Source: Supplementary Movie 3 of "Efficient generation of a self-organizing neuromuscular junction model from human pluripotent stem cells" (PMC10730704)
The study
The authors differentiate human pluripotent stem cells in adherent culture so that spinal cord neurons, skeletal muscle and glia develop together in one dish, and test how these cells interact.

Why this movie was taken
It is part of the functional tests of the cultures, at about day 75 (line H1 or XM001; which one is not stated). Cells were loaded with the dye Fluo8-AM (greyscale, brighter when calcium rises) and filmed by spinning disk confocal at 37 °C, at 20 frames per second for 2-3 min per condition. Conditions were untreated (spontaneous activity) and 10 µM curare, a blocker of the acetylcholine receptor. One greyscale field is shown at a time; the untreated and curare recordings probably follow one another, but this is inferred. Magenta and green arrows mark selected cells, presumably muscle cells and neurons, which the authors told apart by shape; the text available does not give the arrow code. No clock or scale bar is visible in the frames seen, and playback speed is unknown.

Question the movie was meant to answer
What calcium activity do the neurons and muscle cells show, and does it differ between the untreated and curare conditions in either cell type?

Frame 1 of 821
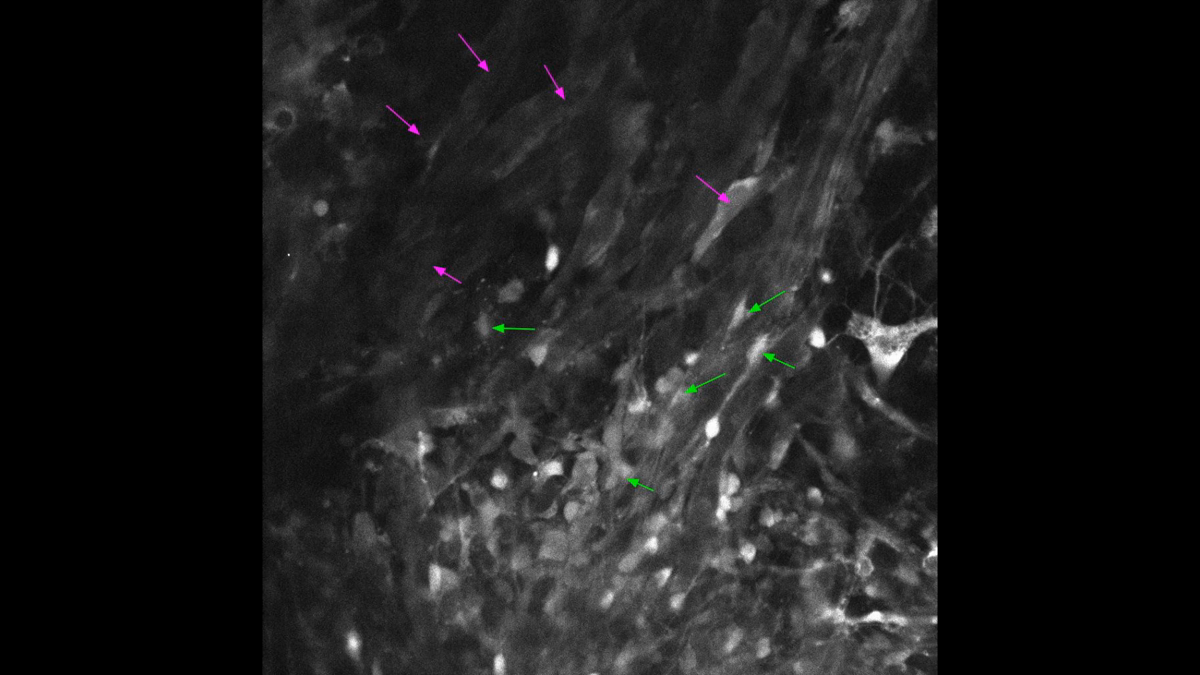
This culture holds a nerve-to-muscle circuit in one dish: compact cells with thin processes, probably neurons (green arrows), crowd one region, while broad, elongated cells with the shape of myotubes (magenta arrows) run roughly parallel beside them. Aligned fibre-like bundles extend from the crowded area along the muscle region, and could include axons reaching their targets. A large, branched cell at the margin may be glial, but shape alone cannot settle that.

At a working neuromuscular junction, a motor neuron spike opens presynaptic calcium channels and releases acetylcholine; nicotinic receptors then depolarise the muscle, and its sarcoplasmic reticulum releases the calcium that drives contraction. Fluo8 can report calcium rises in both partners. Curare competes with acetylcholine at the receptor, so it should silence nerve-driven muscle transients while largely sparing neuronal firing, unless the neurons also depend on nicotinic transmission. Muscle activity that persisted would point to an intrinsic source.

In this frame, presumably untreated, most marked muscle cells are dim, consistent with low resting calcium, and one is brighter. The marked neurons are moderately bright, and some small, rounded cells are very bright. Uneven dye loading, focus or stressed cells could explain these differences, so a single frame cannot show who is firing.

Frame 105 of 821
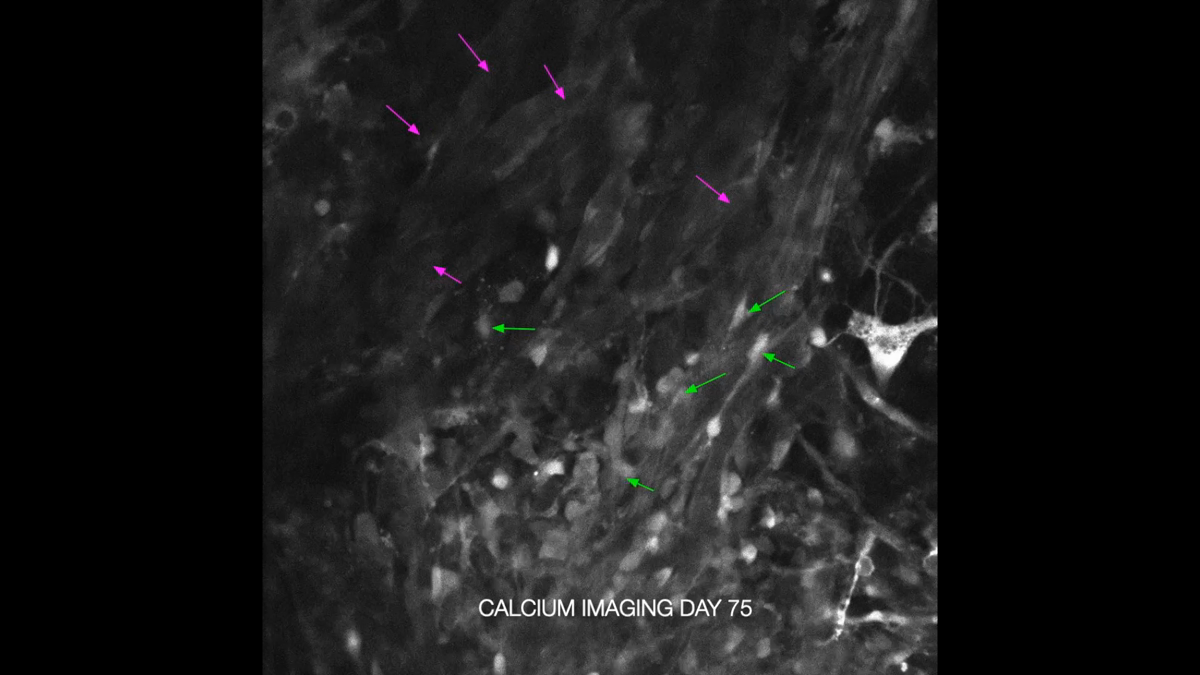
The muscle cells fire repeated calcium transients, each at its own pace. The marked myotube nearest the neurons, bright at the start, lights along its length four more times (near frames 11, 23, 47 and 77), more than doubling its brightness before going dark, so its first brightness was a transient rather than uneven dye loading. Of two far myotubes, the narrow one lights five times and the broad one about every 8 frames. The one at the muscle's outer edge stays bright for about 15 frames, then flickers every 5 or 6 frames or faster. Only the marked cell beside the isolated marked neuron stays dim. Each recovery means calcium is cleared, probably by SERCA pumping it back into the sarcoplasmic reticulum.

Nearby tissue jerks slightly, so these transients probably drive contraction. Different rhythms suggest separate drives, perhaps different motor axons, rather than one wave spreading through the muscle. Intrinsic pacing would look similar, and only curare can separate these.

The marked neurons show no clear transients, only gradual dimming that could be bleaching; brief spikes could be missed. Beside the large branched cell's territory, a beaded process brightens from one end to the other between about frames 79 and 105 and stays bright, a slow calcium rise spreading along a neuronal or glial process.

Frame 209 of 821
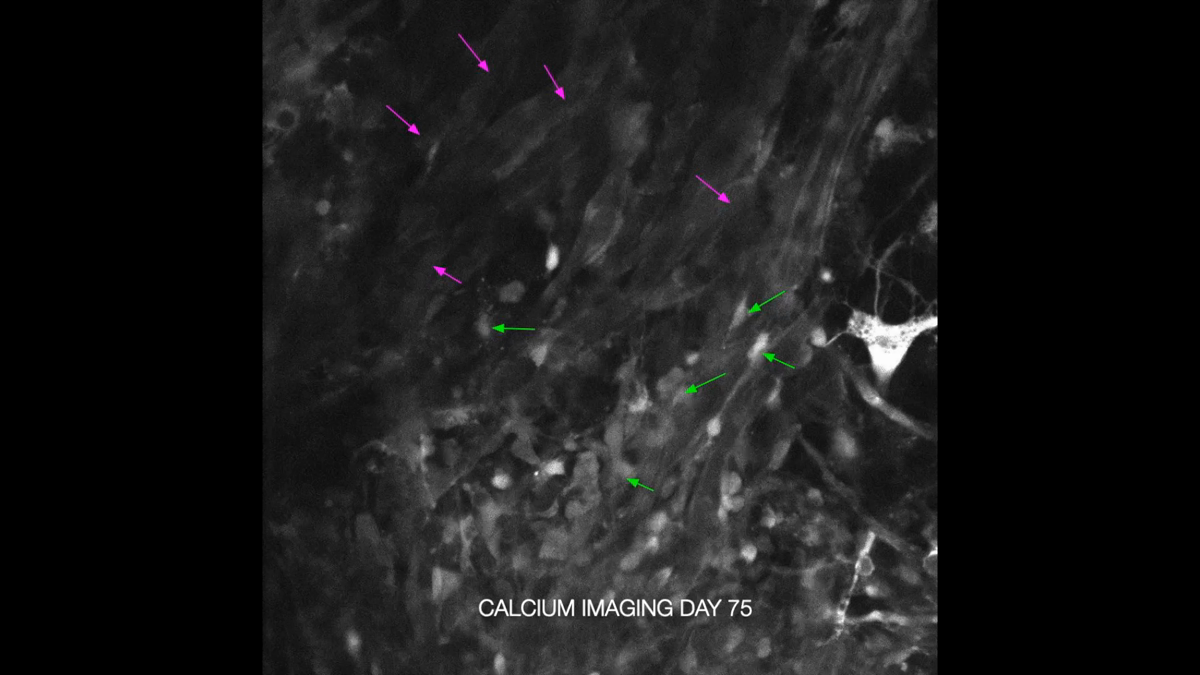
The myotubes keep firing discrete calcium transients and recovering fully between them, so stores are released and refilled repeatedly. The marked myotube nearest the neurons fires three times at similar strength (near frames 109, 141 and 175), roughly every 33 frames. The far narrow myotube also fires three times, the far broad one about ten times, and the edge one flickers throughout. The marked myotube beside the isolated marked neuron, silent until now, fires once near frame 169.

That first event is followed within about 6 frames by the far narrow cell and then by the one nearest the neurons, whereas at frame 123 the far narrow cell fired without either. Their timing is therefore neither locked nor mutually exclusive. That fits separate motor inputs that sometimes coincide, but independent intrinsic pacing would do the same. Each cell lights as a unit while its neighbours stay dark, arguing against calcium spreading freely between fibres.

The marked neurons still show no clear transient, so no neuronal spike can be paired with a muscle response. The large branched cell and its arm brighten steadily over most of the interval without flashing, suggesting a slow calcium rise. That would suit a glial cell, but does not identify it.

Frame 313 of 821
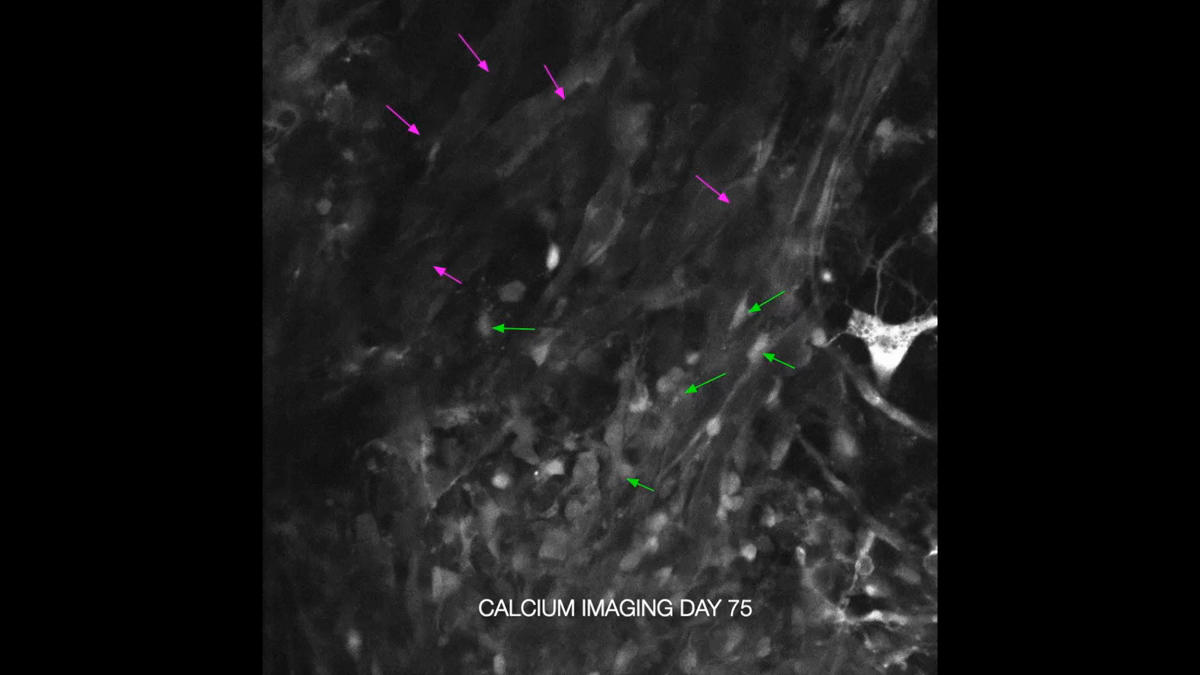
All five marked myotubes fire calcium transients in this interval, at very different rates. The one nearest the neurons fires three times (near frames 217, 261 and 297), each time roughly doubling its brightness or more and returning to dim, so its store refills well enough to keep releasing. Its intervals have lengthened to about 40 frames. The far narrow myotube also fires three times, strongly, once just before its partner at frame 261 and otherwise apart from it. The marked cell beside the isolated marked neuron fires once, near frame 237, while the far broad and edge myotubes repeat every 8 and 5 to 6 frames. Each cell lights with a sharp edge against dark neighbours, consistent with excitation spreading along its own membrane. Such steady, unequal rhythms fit motor axons firing tonically at their own rates, or intrinsic pacemakers.

The marked neurons show no matching rise. Tissue beside the most strongly lit myotube shifts slightly with each of its transients, as expected if it contracts.

Near the large branched cell, the beaded process has dimmed, while an adjoining branch brightens abruptly near frame 237 and then partly fades. This local signalling outlasts single muscle transients and could be glial or neuronal; it also shows that the earlier sustained rise was reversible.

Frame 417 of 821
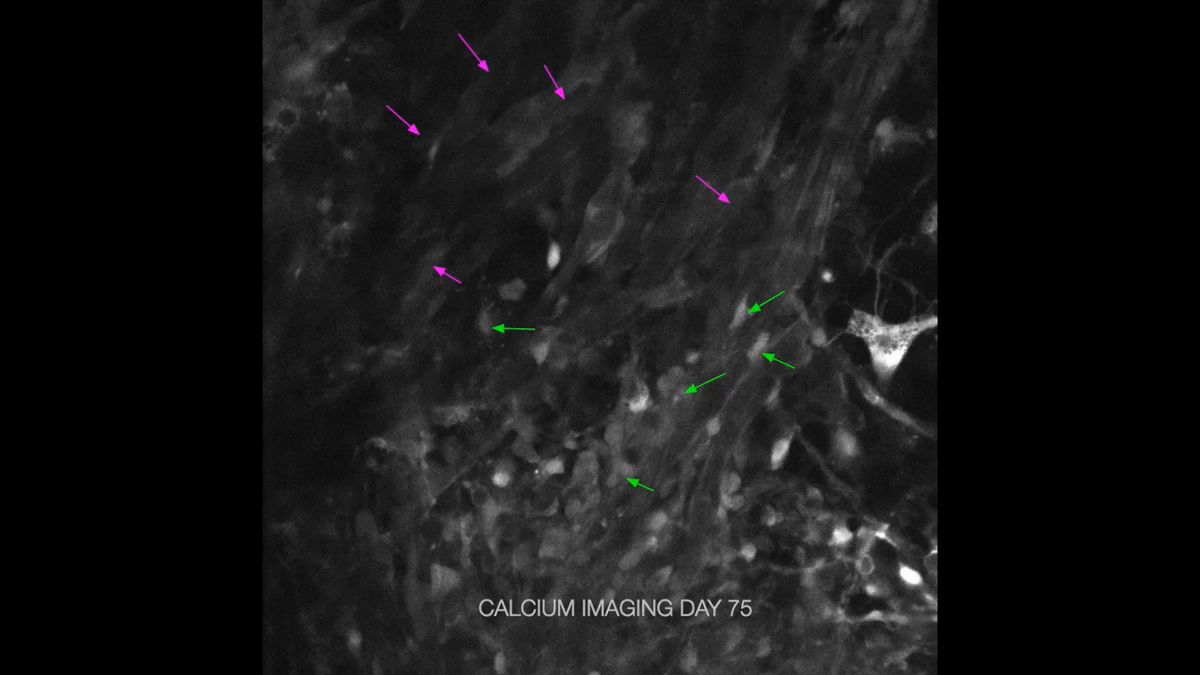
The muscle speeds up late in this interval. The marked myotube nearest the neurons fires near frames 343 and 385, then again at 401 and 411, so its intervals shorten from about 40 frames to about 10. The far narrow myotube likewise fires at 321 and 373, then at 391, 403 and 413, and the rarely active cell beside the isolated marked neuron fires at 391, 409 and 415. The far broad myotube instead becomes weaker and less regular. Three cells quickening together suggests shared drive, perhaps a burst in the neurons supplying them, although each still lights and recovers separately.

Cells outside the muscle brighten around the same time. A compact, unmarked cell in the neuron-rich region begins rising near frame 391, about doubles by 407 and is already falling. Beside the large branched cell, one cell brightens from about frame 355 and another jumps near 403. These could be neurons firing bursts, which would sum into sustained Fluo8 rises, or glial cells; none is shown to drive the muscle. The large branched cell's arm is now dimming, so its slow rise also reverses.

The marked neurons show no clear transient, so if they join this burst the dye does not reveal it.

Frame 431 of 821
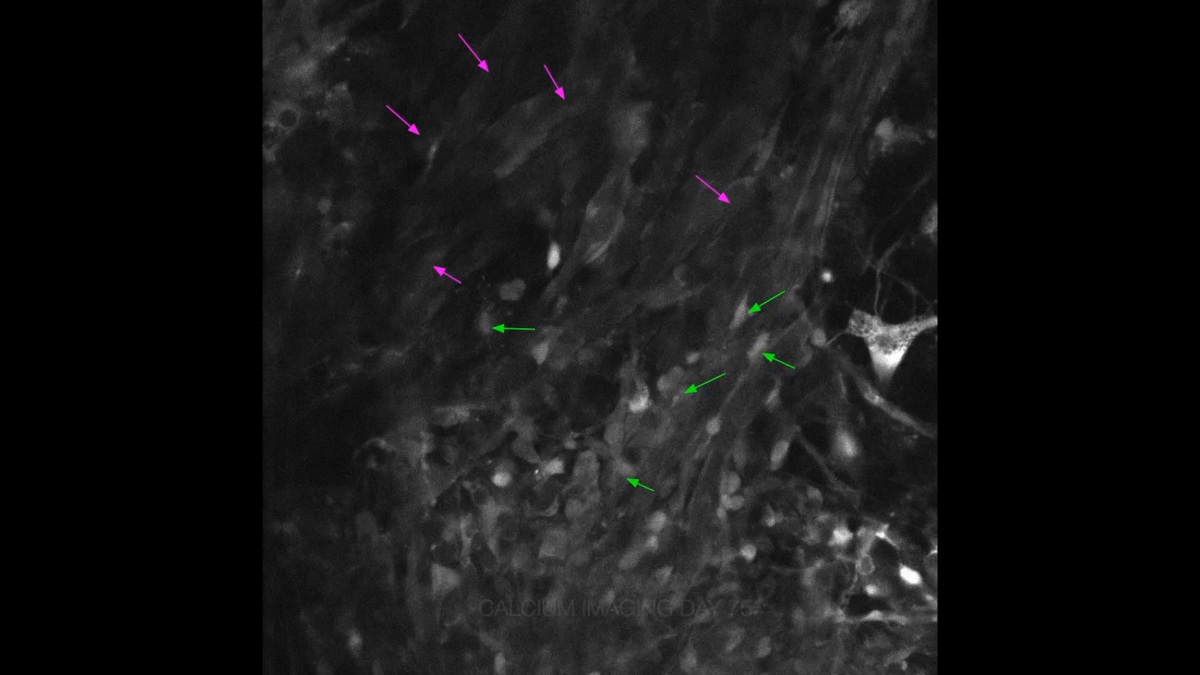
The quickened muscle firing continues. In these few frames the marked myotube nearest the neurons lights at about frame 423 and the far narrow one at 425, while the cell beside the isolated marked neuron pulses near 421, 425 and 429 and the far broad one near 419 and 429. Each brightens for only a frame or a few and falls back, which fits brief release from the sarcoplasmic reticulum followed by rapid re-uptake. They fire close together but in sequence, so a raised common drive with separate inputs fits better than one synchronous wave; the short interval cannot decide it.

The field, cell outlines and arrows are continuous with the preceding frames, so this is still the first, presumably untreated, recording, and these transients say nothing about curare.

The compact, unmarked cell that brightened earlier returns close to its resting level over the interval, far more slowly than a muscle flash. This fits calcium clearance after a burst in a neuron, or a slow glial signal. The marked neurons show no clear transient, so no trigger for the muscle events is visible.

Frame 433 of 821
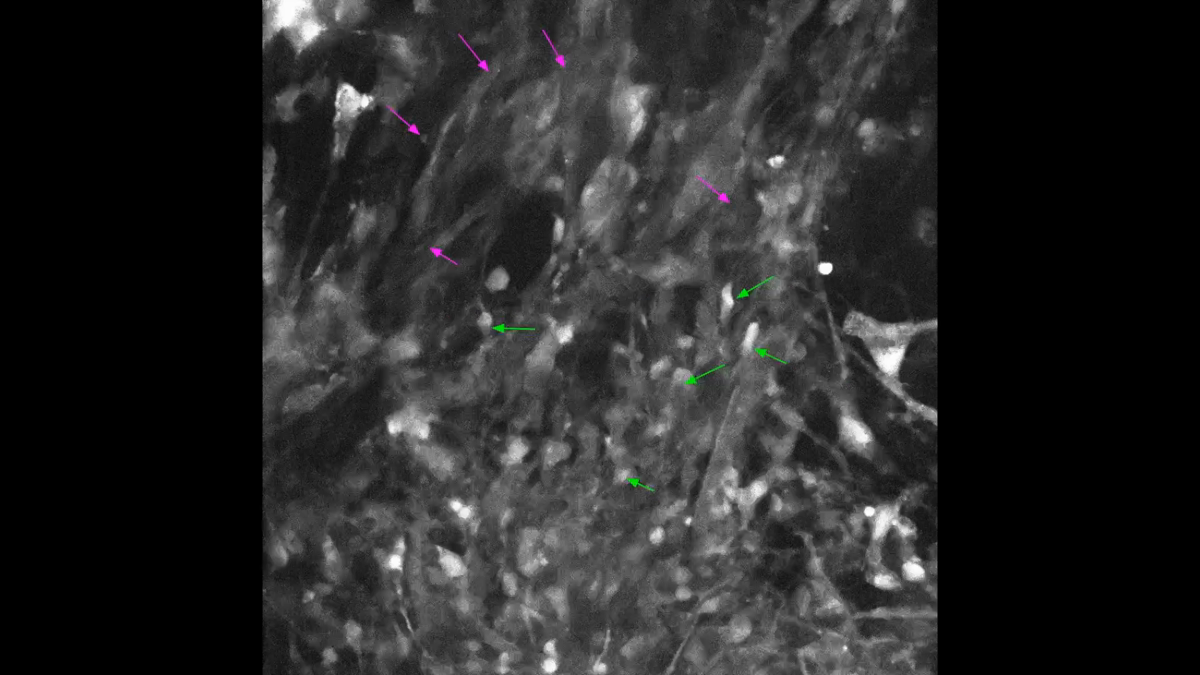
The same nerve-muscle circuit now appears at a later, separately recorded time. Nearly every cell changes brightness, shape or position within a single frame, and several arrows have been re-placed to follow their targets, so this is a cut rather than a calcium response. The large branched cell and several marked neurons are still recognisable. Their neighbours look different, probably because the tissue shifted or the focal plane changed between recordings. The bright myotube nearest the neurons is not recognisable at its marked place, so silence there alone would be weak evidence.

If curare is now present, it should be occupying nicotinic receptors on the muscle, but no label confirms this. The marked neurons look brighter, yet so does most of the field, by about 1.7-fold on average, so display settings, focus or dye loading explain this better than firing. The marked myotubes are not strongly lit, but two frames cannot show silencing. Only flashes measured against this new baseline, and movement of the tissue, can test nerve drive.

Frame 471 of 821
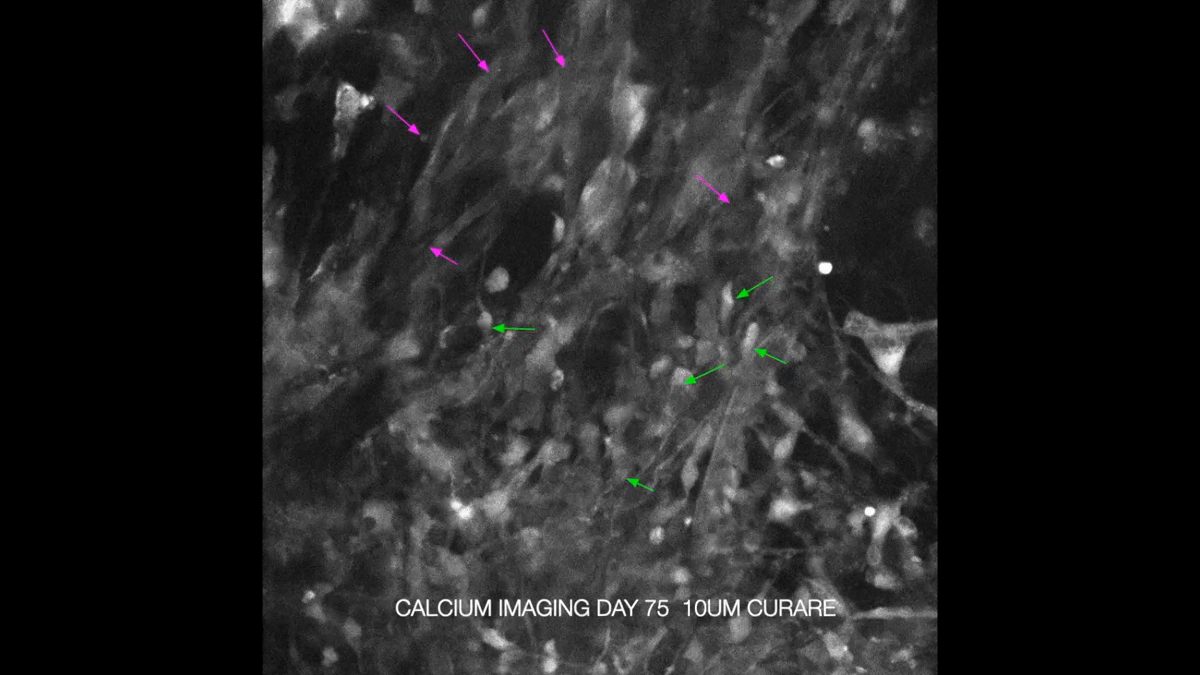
The muscle is quiet under curare: the title now confirms 10 µM of the blocker. None of the marked myotubes lights along its length, although two of them fired every 5 to 10 frames when untreated, so even this short silence is unusual. The tissue has also stopped jerking: muscle-region movement of several tenths of a pixel per step in the first recording falls to about 0.02 pixel. Stillness does not depend on which cells are in focus, so the muscle has stopped contracting, as expected if occupied nicotinic receptors no longer let acetylcholine depolarise the fibres.

The neuron-rich region remains active. The marked neuron deepest in it loses over a third of its brightness by about frame 455. A spindle-shaped cell with thin processes lights near frame 460, and an unmarked cell near the large branched cell almost doubles by about 450 and is already declining. Small bright landmarks between these cells keep their size, brightness and position, so calcium changes explain them better than drifting focus; as calcium rises, Fluo8 fills in a cell's processes. These cells could be neurons or glia. The two elongated marked neurons dim about as much as the whole field, so their dimming is probably not specific.

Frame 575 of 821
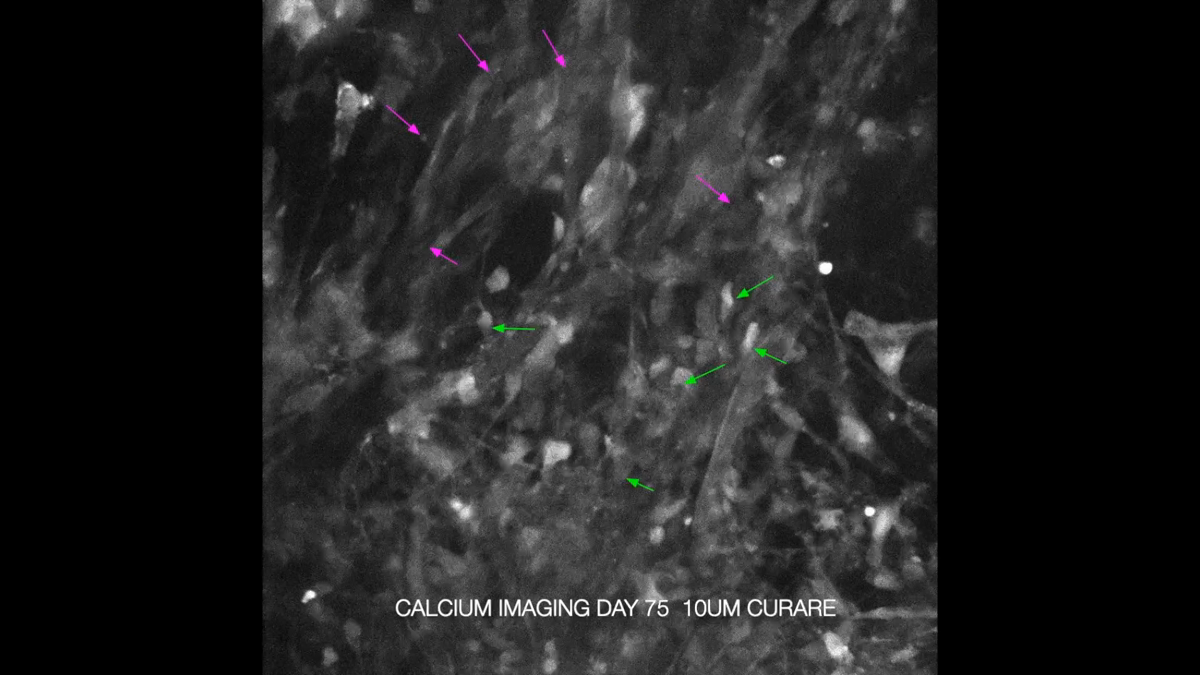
The muscle stays silent under curare while cells in the neuron-rich region keep signalling, which is the split expected if curare blocks the muscle's nicotinic receptors. No marked myotube lights along its length, although untreated intervals of this length each held dozens of transients in all. The tissue also stays motionless, so brief contractions are unlikely to have been missed. This strengthens the case that the earlier firing was nerve-driven.

The marked neuron deepest in the crowded region brightens within about 8 frames of frame 471, holds, then fades into the background by about 555, probably as a burst of spikes loads its soma with calcium that is then cleared. Because it fell and rose again in place, its earlier fading was also calcium. Nearby, one compact unmarked cell peaks near frame 520 and declines as its neighbour rises and stays bright, and an elongated cluster farther off nearly doubles and then falls. Each keeps its own time course, so they do not fire as one network. These could be neurons or glia.

The spindle-shaped cells and their processes sink back to background, while fixed landmarks among them stay sharp, so they too are probably clearing a calcium load.

